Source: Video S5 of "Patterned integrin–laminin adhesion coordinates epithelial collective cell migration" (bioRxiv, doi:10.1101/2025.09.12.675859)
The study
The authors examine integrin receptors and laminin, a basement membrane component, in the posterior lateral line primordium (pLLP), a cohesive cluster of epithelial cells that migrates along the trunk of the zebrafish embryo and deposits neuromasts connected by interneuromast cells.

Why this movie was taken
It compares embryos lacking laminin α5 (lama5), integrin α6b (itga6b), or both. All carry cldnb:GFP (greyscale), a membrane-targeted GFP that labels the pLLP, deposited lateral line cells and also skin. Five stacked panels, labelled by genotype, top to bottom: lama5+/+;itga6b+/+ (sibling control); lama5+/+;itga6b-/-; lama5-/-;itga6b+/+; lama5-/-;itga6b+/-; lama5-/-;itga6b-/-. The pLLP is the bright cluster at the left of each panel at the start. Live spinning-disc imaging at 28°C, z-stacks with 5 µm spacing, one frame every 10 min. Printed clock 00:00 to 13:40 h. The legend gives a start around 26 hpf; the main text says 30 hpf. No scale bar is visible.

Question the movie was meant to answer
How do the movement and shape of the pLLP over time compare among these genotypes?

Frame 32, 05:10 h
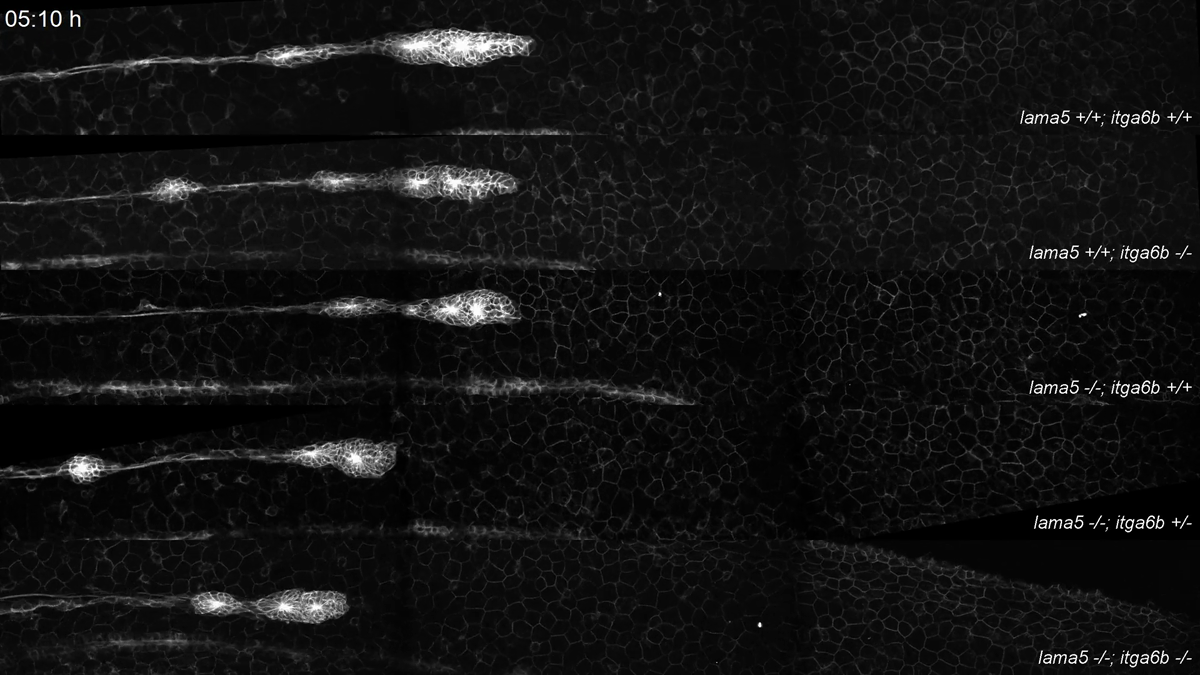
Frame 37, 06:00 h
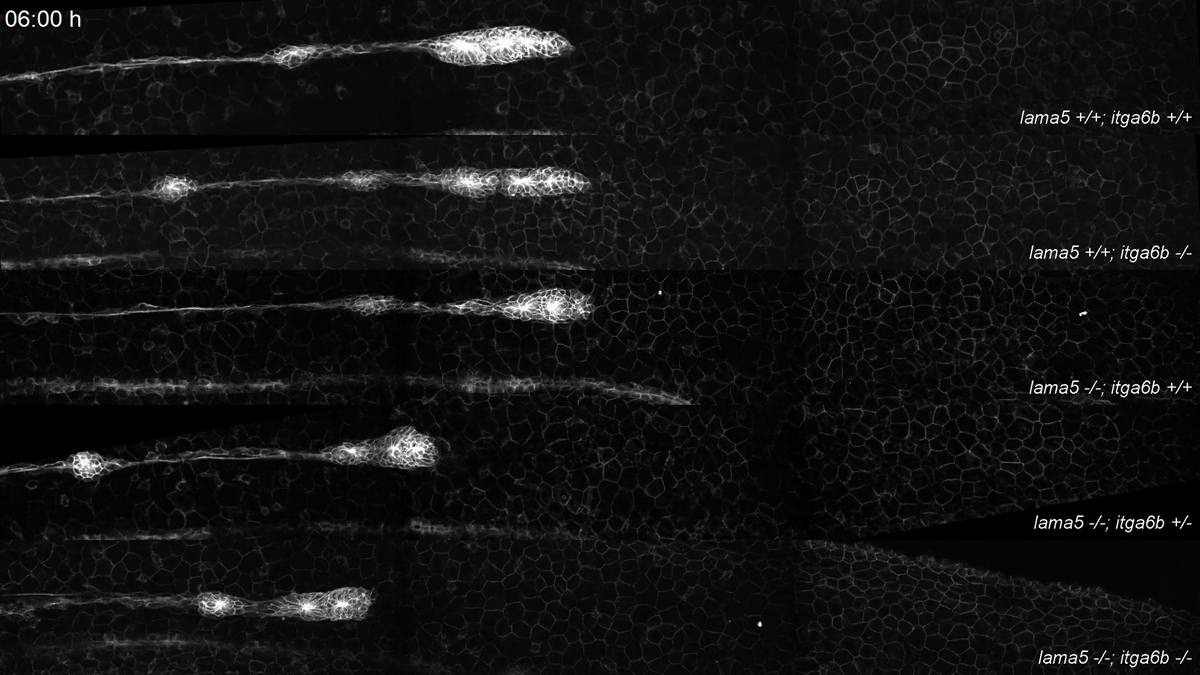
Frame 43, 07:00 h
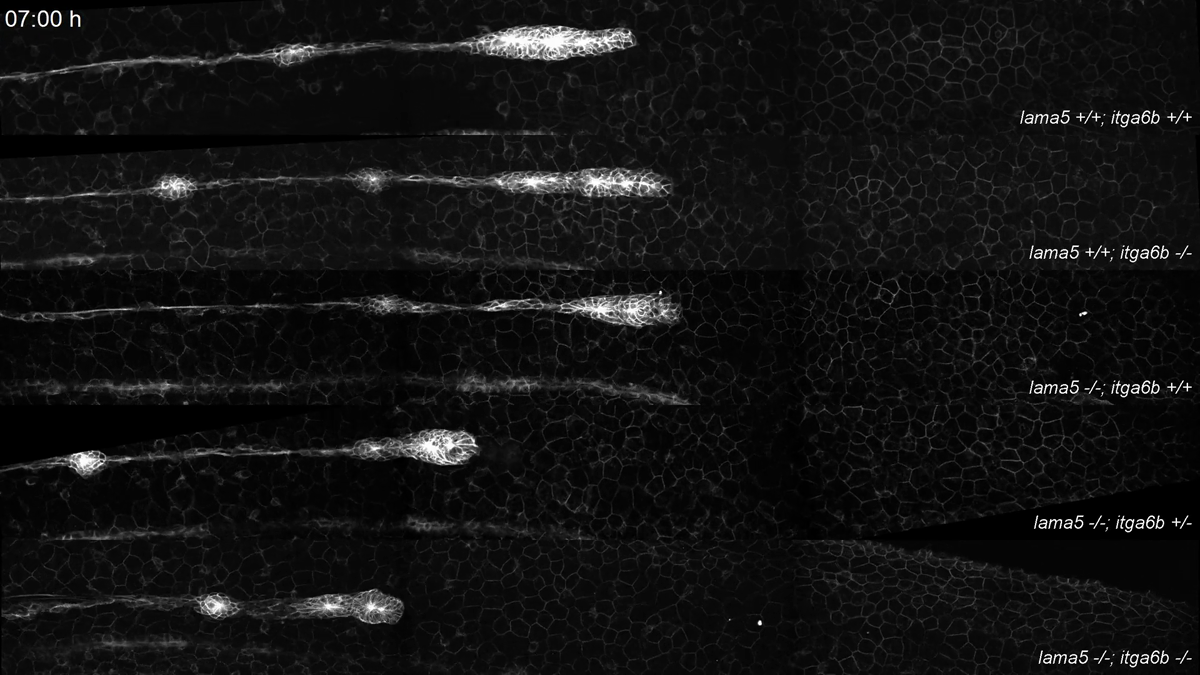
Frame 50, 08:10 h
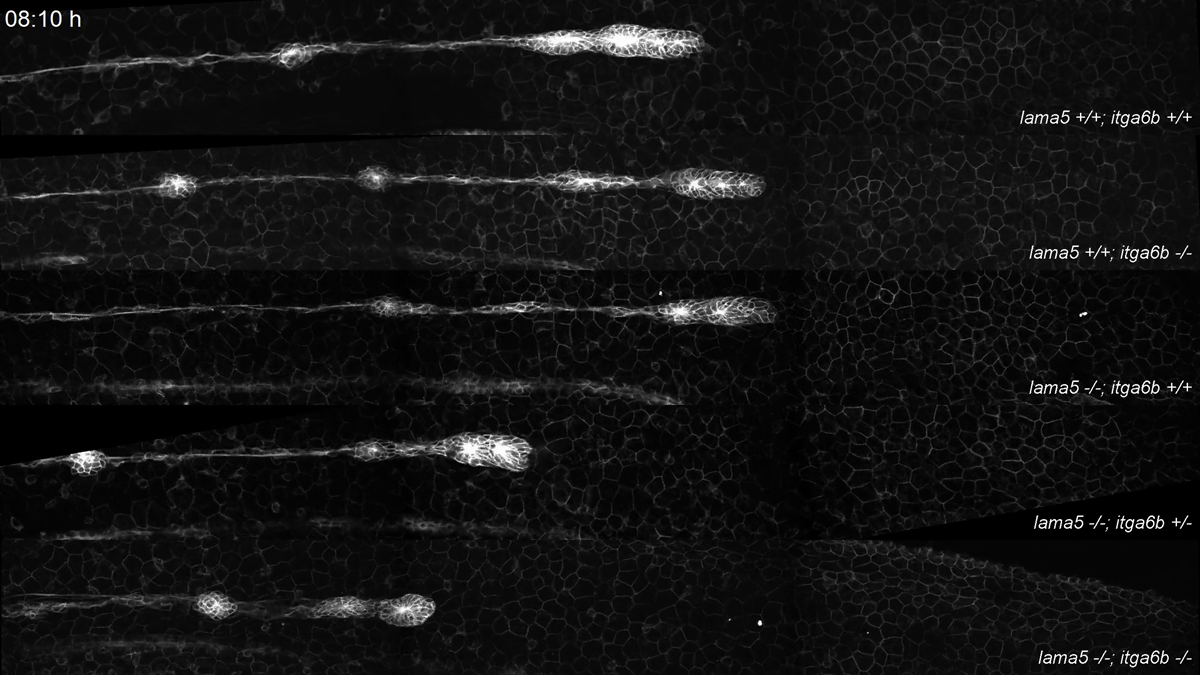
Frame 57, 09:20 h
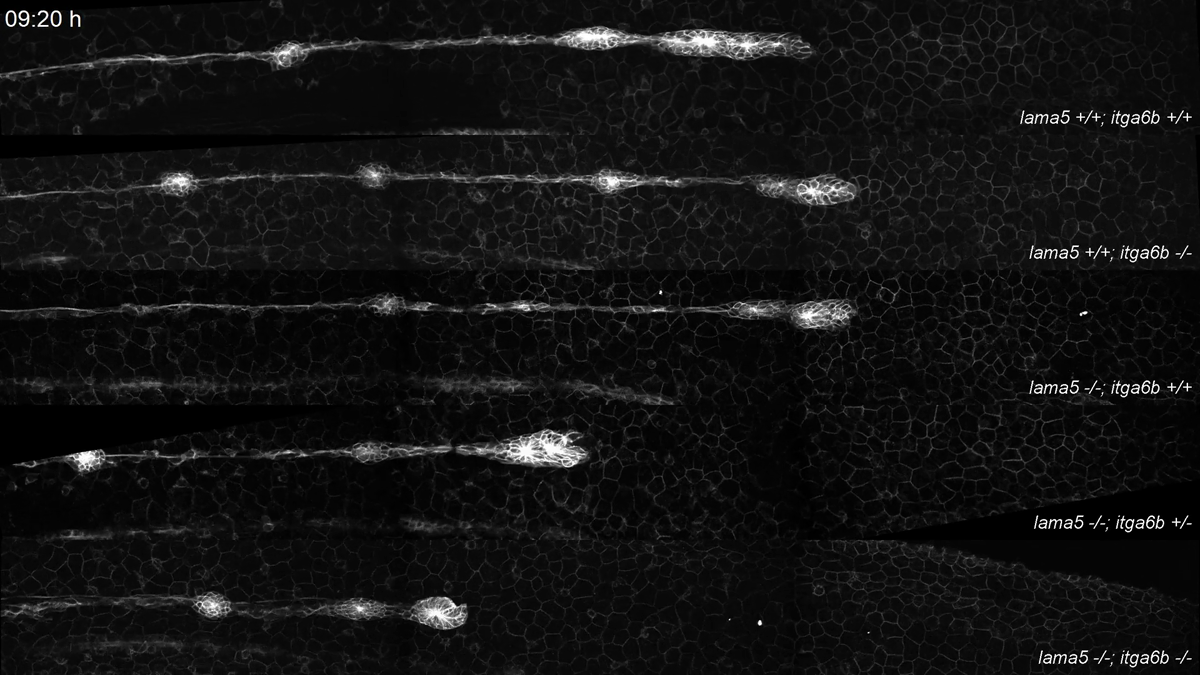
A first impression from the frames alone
Two front apical centres become one, and the cells of the whole front radiate from it to the tip. Frames: at 07:00 the bulb holds two neighbouring apical foci. From about 07:20-07:40 there is one large focus with elongated cells fanning out to the advancing edge, leaving almost no unpatterned leading zone. Established: leading cells are normally more mesenchymal, with rosettes forming behind them. Inference: weak grip may let the rear catch up so that leaders are absorbed into a rosette. That would cost the cluster its crawling front and could make slowness self-reinforcing. The reverse order, with fate change first and slowing second, is also possible. Some rosette fusion occurs in normal primordia.

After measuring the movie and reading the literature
Two front rosettes merge in one double mutant
In one fish embryo lacking both laminin alpha-5 and integrin alpha-6b, two apical centres at the front of the migrating lateral line cluster merge into one, an event the authors already report; the merge neither removes the leading cells nor coincides with a drop in speed.

Said first: the tests that the first reader's explanation needs, tracked leaders and fate reporters, cannot be run on this movie, and the measurements that can be made go against it. The merge is seen in one embryo, and neither of the two other double-mutant movies repeats it.

A migrating lateral line primordium carries rosettes, groups of cells constricted to a shared apical point, behind a front of less organised leading cells. In the lama5;itga6b double mutant, two such points in the front bulb become one. A faint anterior streak at frames 40-42 becomes a separate core at frame 43, 10 px ahead of the established one, and by frame 47 the two are joined and remain so. A tile seam lies at or just beyond this point; it cannot explain two cores but may add to later brightening. The anterior centre was young and weak, so capture of a new constriction by its older neighbour fits as well as fusion of two full rosettes. The same display shows front centres staying apart in the lama5-/-;itga6b+/- panel.

The claimed consequence is not supported. The main centre lies 30-36 px from the tip before and 30-40 px after, and a lobe of unpatterned cells soon projects ahead of it. Speed is 29 px/h before, 31 during and 29 just after; the drop to 14 and then 10 px/h comes about four hours later. The next rosette behind is being left behind during the merge, its gap growing from 40 to about 72 px, so the rear as a whole is not catching up. Pressure within the bulb remains untested.

In Video S7 (90 frames) front centres stay distinct. In S6 (1 h 39 min) one front centre persists behind a protruding edge. Siblings and the strongest integrin mutants in S1 could not be scored.

The paper already reports fusing rosette centres in this genotype, illustrates one in Fig 7M-M' and offers rear pushing without front stretching as the cause. The published version repeats this. Figs 6, S4, S5 and S6 add no fusion count. The mechanism has a precedent: slowing leading cells through cxcl12a overexpression fused rosettes in 10 of 10 primordia.

A weaker idea, that merging locks the front and leads to stalling, is also doubtful: the front centre held its place for hours before the merge, and in S7 it does so with no merge. An ordinary, already reported event; low score.

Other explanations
(1) Leaders absorbed, front lost, slowness self-reinforcing: about 3%. The tests it needs (tracked leaders, Wnt/lef1 and FGF reporters) cannot be run on this movie. The measurable ones came out against it: unchanged focus-to-tip distance, a persisting tip lobe, unchanged speed for hours, and a double-mutant front still protruding ahead of a large rosette in S6. For it: cells fan towards the tip at frames 46-50.
(2) The nascent constriction dissolves and its cells join the neighbour, rather than two rosettes fusing: about 17%. Hard to separate at this resolution.
(3) Two centres at different depths overlapping in projection: about 5%. They remain one to the end of the movie, but no z-data are available.
(4) Tile seam or display effect: under 3% for the merge, likely for some of the later brightness.
Rival 1 concerns the consequence and can coexist with a real merge.

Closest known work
Nearest: PMC13286361 (opened by text search), the published version of this study, Development 2026: same genotype, same fusion, same mechanical reading. Mechanism: PMC13405218 (opened by text search) and preprint PMC12190344 (opened by text search): selective slowing of leading cells causes rosette fusion, 10/10 primordia with cxcl12a overexpression and 2/8 with partial knockdown; the wild-type control shown did not fuse; models reproduce it. Same: two apical constrictions become one when the front is slow. Differs: chemokine rather than adhesion perturbation. PMC5235355 (title and abstract only): Notch stabilises rosettes. Left as new: nothing beyond one more example, with its timing relative to speed.

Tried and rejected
Sibling comparison: no clear fusion seen in the sibling panel, but it is too bright and crowded to score, so 'siblings never fuse' is not claimed. Automatic first-focus distance by genotype picked single junctions and was replaced by kymographs. Bulb length hit its 85 px search limit at most frames 34-44, so compression could not be tested. Double-mutant tip positions before frame 6 are mis-segmented and unused. The S1 kymograph failed on panels 3-4, which locked onto background or labels. S6 kymograph is near saturation; its frames were judged by eye. A link between fusion and a locked front focus was considered and lowered after S7 showed a steady focus without fusion.

